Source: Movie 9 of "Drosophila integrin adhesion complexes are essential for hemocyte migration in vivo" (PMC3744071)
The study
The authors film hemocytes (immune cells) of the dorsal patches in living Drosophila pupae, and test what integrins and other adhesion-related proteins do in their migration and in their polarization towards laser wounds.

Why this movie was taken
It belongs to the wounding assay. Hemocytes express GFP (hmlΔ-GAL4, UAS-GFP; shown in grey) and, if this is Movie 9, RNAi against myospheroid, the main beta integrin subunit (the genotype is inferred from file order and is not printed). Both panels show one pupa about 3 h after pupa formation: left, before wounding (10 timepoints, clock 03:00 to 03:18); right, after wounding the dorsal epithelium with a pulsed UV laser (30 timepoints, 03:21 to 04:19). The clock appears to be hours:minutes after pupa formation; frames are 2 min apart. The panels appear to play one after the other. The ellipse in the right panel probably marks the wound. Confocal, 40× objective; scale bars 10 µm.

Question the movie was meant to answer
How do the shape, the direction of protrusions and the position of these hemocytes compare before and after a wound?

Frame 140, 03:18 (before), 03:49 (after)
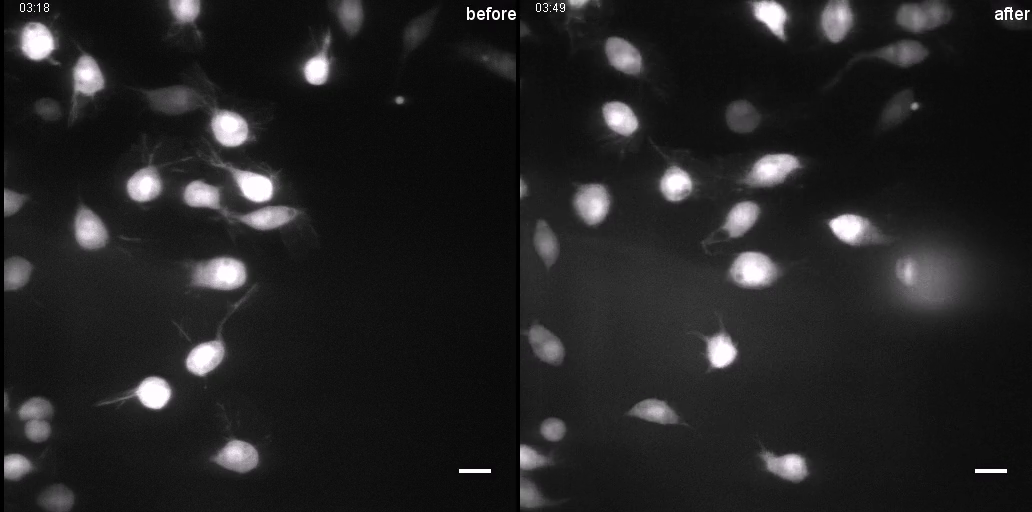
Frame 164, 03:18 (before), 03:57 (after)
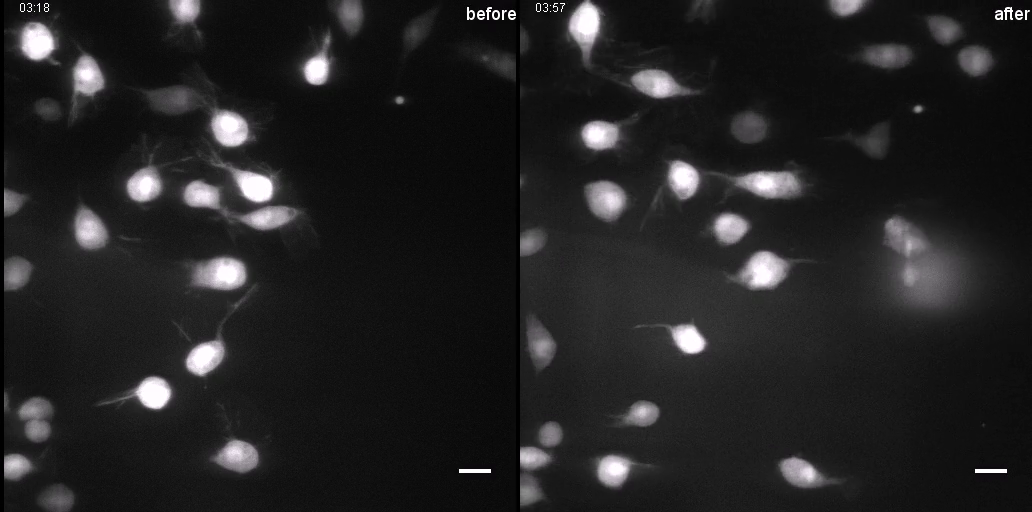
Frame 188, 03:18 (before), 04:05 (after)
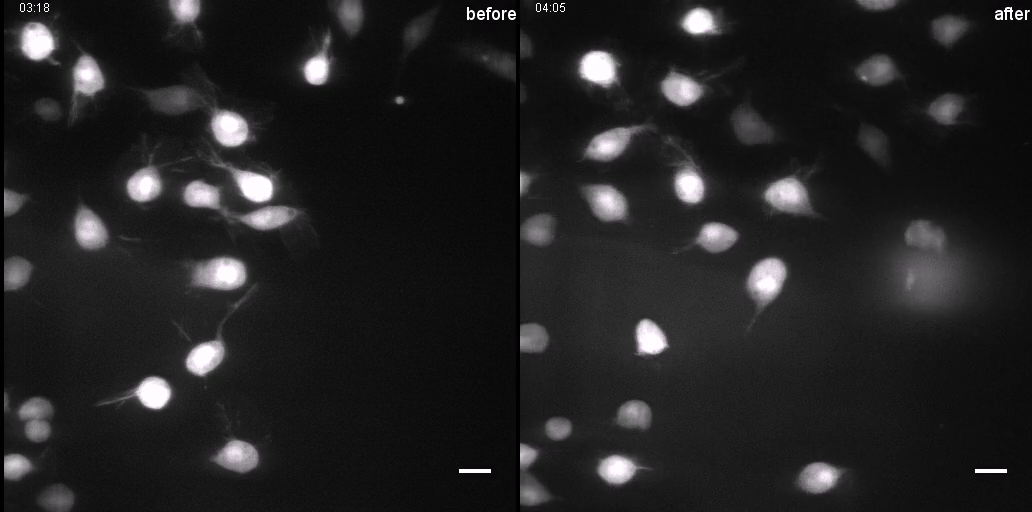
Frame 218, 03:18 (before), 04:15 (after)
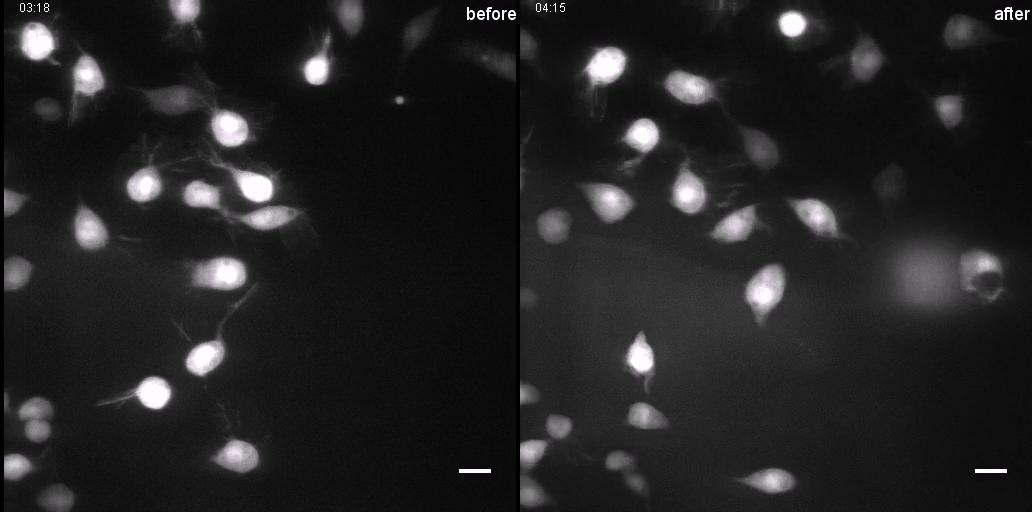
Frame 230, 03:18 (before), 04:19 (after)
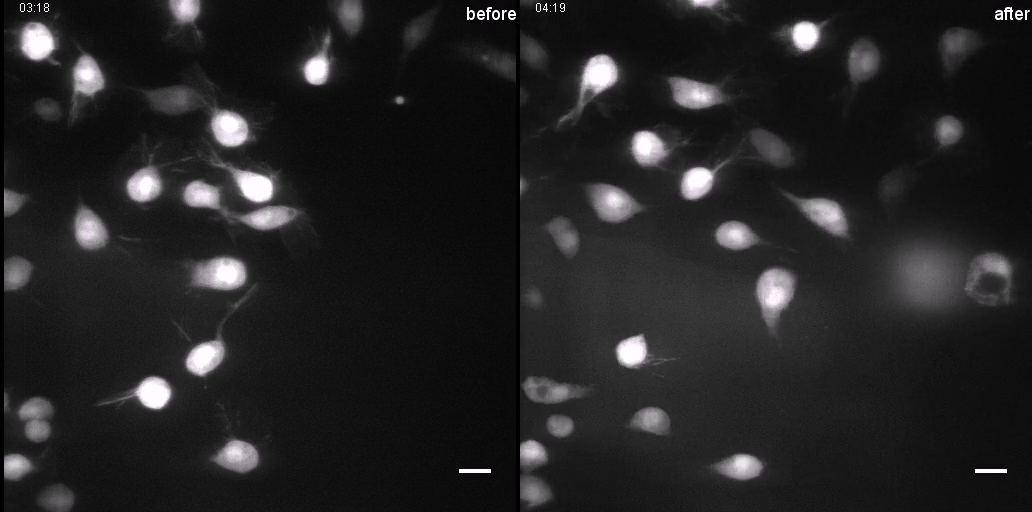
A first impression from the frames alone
A recruited hemocyte crosses the wound, leaves it and becomes a ring around a dark pocket about 8 µm wide. Frames show: the cell stretches along the damaged edge by 04:07, emerges on the far side, curves around a dark pocket from 04:11 and is a ring by 04:19, with its signal brightening again. Established: hemocytes engulf debris. Inference: the cell may have taken up or wrapped a large piece of damaged tissue, and its load may have ended its attraction to the wound. A huge vacuole, or a cell spread around an unlabelled object such as a detached epithelial cell, would look the same.

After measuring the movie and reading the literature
Fly immune cell forms ring beside a wound
In one normal (control) fly pupa, one immune cell slides along the rim of a laser wound and, just outside it, becomes a ring round a dark pocket about 6 to 8 micrometres wide, which most likely is ordinary engulfment; similar ring cells also form far from wounds and in an unwounded pupa.

What could not be tested comes first. There is no z-stack, no label on the target and no phagosome marker, so whether anything was swallowed is inferred.

What is seen is one cell. Two hemocytes reach the wound in this movie and one of them becomes a ring. It arrives at the upper rim of the glow, flattens along it, emerges on the far side at 04:09, and from 04:15 surrounds a dark pocket 6.3-7.7 µm wide whose rim is about twice as bright as its inside. Its summed signal falls to 36k at 04:07 and returns to about 100k with a steady background.

The first reading needs three corrections. The cell skirts the wound: its centroid stays at least 10.5 µm from the centre. The pocket is not seen being carried out: it appears at the leading tip, about 20 µm from the centre, and shifts 2-3 µm while the cell body advances 8.5 µm, with horizontal drift of at most 0.4 µm. And the cell was already moving to the far side before any pocket was seen, so a load that ended its attraction to the wound is not supported.

A cup closing over a stationary body fits best (about 65%). Two measurements speak against it: the pocket grows from 4.4 to 7.7 µm, and no object is visible beforehand. A swelling vacuole therefore stays a serious rival (about 17%).

Nor is the ring tied to the wound. At least three cells in s13 and one in s10 hold large pockets, one about 64 µm and one about 98 µm from the wound. One cell in the unwounded control panel of s8 also becomes a ring. In s12 a cell skirts the rim to the far side but forms no clear ring; s11 shows none. The full sequence repeats in 0 of 4 other wounding movies, so wound debris as the target is only about 40% likely.

The source paper does not discuss this in the text read. All three figures and the supplementary PDF were opened. Fig. 3A settles the genotype: its 'yv' control panels are this field at 03:18 and 03:49, so this is control Movie 8, not myospheroid RNAi.

The behaviour is known: fly embryonic macrophages envelop UV-killed epithelial cells in cups about 10 µm wide and engulf debris at laser wounds (PMC7262594), and pupal hemocytes eat debris at the wound periphery (PMC6113741). The useful by-product is the genotype correction.

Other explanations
1) Swelling vacuole or macropinosome, with or without photodamage: about 17%. For: the pocket widens 4.4 to 7.7 µm with no visible object; a ring appears in an unwounded cell; the first recruited cell has dark spots. Against: the ring starts in a thin tip, holds its place as the body moves, and the cell regains signal. 
2) Spreading round an obstacle (intact unlabelled cell, fat-body fragment) without internalising it: about 13%. For: stationary pocket, and the movie ends at ring stage. Against: the cell rounds up on it; not decisive.
3) Two cells, an open fold, or an optical section through a bent cell: about 5%. Against: one continuous cell, rim found on 23-24 of 24 rays from 04:15. No z-stack, so not excluded.
4) Codec, splice or display artefact: below 1%.

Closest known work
Nearest: PMC7262594 (opened passages). Embryonic Drosophila macrophages envelop UV-killed epithelial cells in one or two phagocytic cups about 10 µm across, nearly as large as the cell body, and engulf debris at laser-wound edges, reaching material away from the edge. Same: fly macrophage, UV damage, very large single cup. Differs: embryo, Annexin V and actin labels. What is left as new: only one unlabelled example in the early pupal dorsal patch.
PMC6113741 (opened passages): at pupal wounds, debris is displaced to the periphery, where hemocytes engulf it. Differs: labelled nuclei, focus on fat body cells.
PMC6101747 (opened passages): pupal hemocytes phagocytose debris at wing wounds, and marked cells are followed as they leave. Differs: tissue and stage.
PMC4912690 (opened passages): engulfed corpses appear as large vacuoles in GFP macrophages; embryo.
PMC3863427 (opened passages): pupal hemocytes are vacuolated from phagocytosis of larval tissue at 24 h; no wound in the passages read.
PMC6516643: search result only, not opened.

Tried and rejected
Pre-existing object at the pocket site, 03:23-04:07: none seen, contrast too low to exclude one. Automatic ring detector on five wounding movies: recovers the known rings, but most hits are gaps between cells, so its counts are not used; no pre-wound hit looked like a large ring by eye. Drift: tracking the bright speck failed and a centre-of-mass glow measure moved up to 2.8 µm because a cell entered it; the Gaussian fit to the lower glow is the usable test (x only; y was fixed). Bleaching or display change: rejected. s10 radial fits other than 9.5 µm at 03:49 lock onto folds inside the body. My first report said s12 and s8 were without such cells or not analysed; checks change that.

